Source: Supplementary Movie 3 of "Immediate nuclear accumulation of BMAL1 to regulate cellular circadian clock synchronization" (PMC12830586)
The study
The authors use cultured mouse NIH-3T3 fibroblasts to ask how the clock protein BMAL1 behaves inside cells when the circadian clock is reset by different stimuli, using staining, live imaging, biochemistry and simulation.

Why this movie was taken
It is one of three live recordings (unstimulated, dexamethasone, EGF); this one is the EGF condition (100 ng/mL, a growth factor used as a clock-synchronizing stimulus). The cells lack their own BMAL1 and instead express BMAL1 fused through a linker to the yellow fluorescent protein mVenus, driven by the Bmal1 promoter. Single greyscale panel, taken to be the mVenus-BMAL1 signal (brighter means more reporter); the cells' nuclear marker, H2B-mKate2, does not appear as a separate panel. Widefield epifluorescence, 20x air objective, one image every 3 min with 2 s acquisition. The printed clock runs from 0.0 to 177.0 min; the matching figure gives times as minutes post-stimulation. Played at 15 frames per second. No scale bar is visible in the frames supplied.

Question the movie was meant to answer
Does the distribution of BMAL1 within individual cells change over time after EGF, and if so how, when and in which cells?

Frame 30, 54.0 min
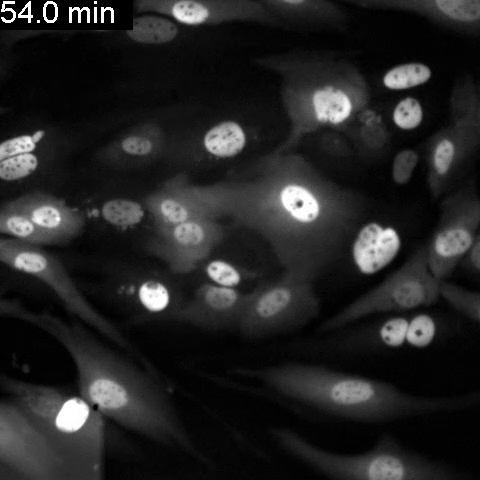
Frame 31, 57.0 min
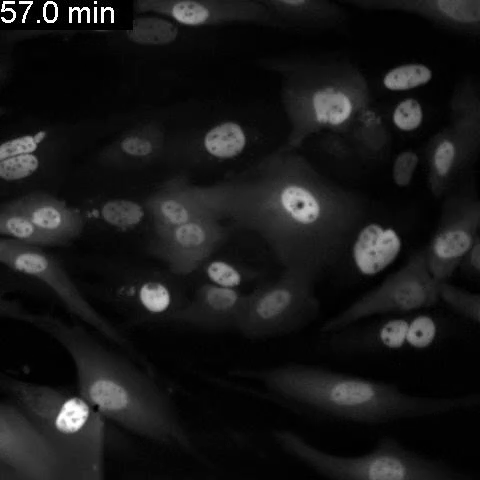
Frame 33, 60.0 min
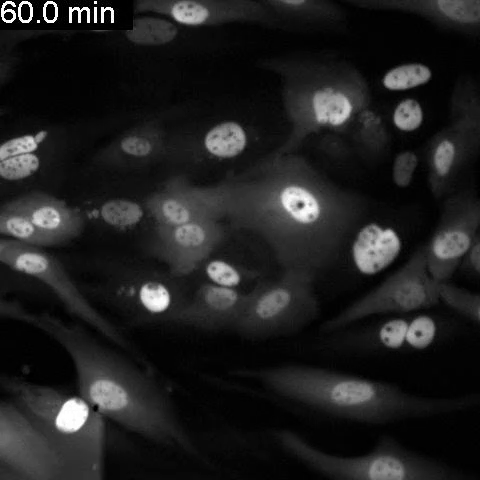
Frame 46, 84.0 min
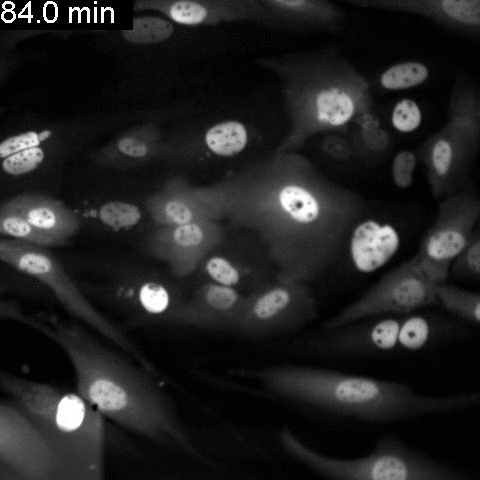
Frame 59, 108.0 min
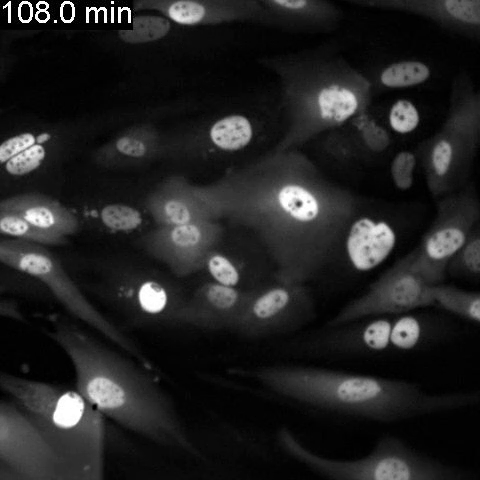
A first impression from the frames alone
BMAL1 cycles as a sawtooth in single cells: fast nuclear exit, slow refilling, then exit again. Seen: the granule-edged nucleus fills until 45 min, loses over 40% by 48 min with a cytoplasmic halo appearing, refills over about 100 min, then loses about 40% again at 168-174 min with the halo returning. The oval nucleus falls at 30-36 min, refills by 84 min and beyond, then falls again from about 123 to 138 min as its cytoplasm brightens. Established: BMAL1 shuttles and contains export signals, and the clock itself runs on about 24 h, far slower than these repeats. Inference: slow net import interrupted by a triggered burst of export, or by loss of nuclear retention, resembles an integrate-and-fire (relaxation) process. The granule-edged nucleus dropped after filling to a local maximum both times, so a level-dependent trigger is possible. An unstimulated nucleus in the companion recording shows the same kind of fast loss and refilling, so this may be intrinsic rather than EGF-induced.

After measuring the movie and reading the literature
Some nuclei suddenly lose clock protein, then refill
In all three recordings, with or without stimulus, a minority of nuclei lose part of their tagged BMAL1 within about 15 minutes and most then slowly regain it; a brief tear in the nuclear envelope is the likeliest cause, but the test that would show this could not be run on these movies.

What could not be tested comes first. Calling these events torn nuclear envelopes needs a second, unrelated nuclear cargo or a rupture marker, and each movie shows one channel only. The cause below is inferred.

What is seen is solid. The granule-edged nucleus lost 44% of its BMAL1 in one 3-minute step, refilled over about 100 minutes and fell again by 36%. The oval nucleus fell and refilled too, but each fall took about 15 minutes. After checking by eye I kept 31 drops in 21 nuclei: 7 with EGF, 5 unstimulated, 19 with dexamethasone. It does not need EGF. Eighteen of 31 began with a step of at least 20%; 24 of 31 half-recovered, after a median of 27 minutes. Ten nuclei dropped at least twice, but only about five refilled fully in between, so the full sawtooth is a minority pattern. Unchecked fast rises were as common in the raw detections, so no population-wide asymmetry is claimed.

The proposed trigger, firing at a set level, fits only the first reader's two nuclei out of ten that repeated; others fired at different levels or later climbed well past their firing level.

Envelope rupture with resealing is the best reading, about 65% for the abrupt drops and 40% for the slower ones. For it: a one-sided plume in 4 of 31 events, repeats, slow refilling, and a bleb-like cluster on one nucleus, as known in mouse fibroblasts. Against it: 27 events lack a clear plume, 22 keep falling for 9-15 minutes, some surrounds do not brighten, signal balance is too scattered to show conservation, and two of five unstimulated events coincide with a fall in a neighbour. Regulated export, or calcium-linked squeezing like YAP resets, remains possible.

For the source paper, the narrow point is this. Two of four arrowed 'nuclear accumulation' cells in Fig. 3b, matched by eye, were seen in the movie to lose BMAL1 first and then refill. A third refills from the first frame with no drop seen. This concerns example cells, not the population averages or fixed-cell staining, which I could not test. Supplementary Fig. 7 was read only as a caption.

Left as new: such losses in a BMAL1 reporter. Imaging an unrelated import reporter in the same nuclei would decide the cause.

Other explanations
1. Regulated BMAL1 export or loss of retention (about 20%). For: 13 of 31 graded falls, the coincident neighbours, known shuttling. Against: four one-sided plumes; presence without stimulus is neutral. Missing test: CRM1 inhibition.

Level-triggered (integrate-and-fire) version (under 5%). For: pre-drop levels were alike (within about 15%) in 5 of 10 repeat-dropping nuclei, including both of the reader's (77/88 and 145/139). Against: they differed more in the other 5 (for example 85, 71, 65, 51; 133, 83, 120; 58, 85), and of the five that agreed, three (Movie 1 trk53 and trk62, Movie 2 trk87) later rose about 40% above their firing level with no drop before the movie ended. Only the two original nuclei fit, with two drops each.

2. Calcium- or contraction-driven nuclear squeezing, as in YAP resets (about 12%). For: fast exit and re-entry within 0.5-2 h, and neighbours sometimes together. Against: the published YAP reset needs LATS1/2; no clear shrinkage here, though segmentation was poor in dim phases.

3. Focus, illumination, bleaching or tracking artefact (under 3% for vetted events). The 57-min EGF frame is one and was removed; debris and cytoplasmic detections were discarded by eye. Against: nucleoli stay sharp and most neighbours are steady.

4. Degradation alone: fits events without surround brightening (Movie 2 trk49, trk45) but not those with a halo or the fast refills.

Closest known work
Nearest opened: PMC13761373: NLS-GFP in mouse embryonic fibroblasts; blebs lead to repeated ruptures, 2.2 +/- 0.3 per wild-type bleb; rupture and repair about 10 min. Same: repeated nuclear loss and recovery in unmanipulated fibroblasts. Differs: generic cargo and identified blebs; here the cargo is BMAL1 and a bleb-like structure was noted on one nucleus.

PMC8657813 (opened): interphase ruptures in HT1080 read as mCherry-NLS appearing in cytoplasm and returning. Same readout; different cell and cargo.

PMC7486942 (opened): YAP localization-resets, rapid exodus and re-entry over 0.5-2 h, calcium- and LATS-dependent. Similar curve; different protein and cause.

Listings only, not opened: PMC12302533 (rupture and YAP/TAZ), PMC6347605 (RAE1 and BMAL1 shuttling), PMC5013695 (insulin and BMAL1 nuclear exclusion).

Left as new: the sudden, sometimes repeated loss seen with a BMAL1 reporter, and that 2 arrowed example cells in the source figure are refills after such a loss. No paper found describes the first, from 7 title/abstract searches in open papers.

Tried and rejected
Global dimming at 57-60 min, duplicate frames, early brightness rise: measured and removed. Focus or illumination: rejected for vetted events. EGF specificity: rejected. Fixed firing level: fits 2 of 10. Inconclusive: signal conservation, nuclear shrinkage, paired nuclei in one cell (cell borders unclear), shape of refilling (fraction of gain in the first half 0.25-0.66, apart from one segment with no net refill, so neither clearly exponential nor linear). Not run: clustering of event times, checking fast rises by eye, numerical match of Fig. 3b to the movie. First tracking script timed out.

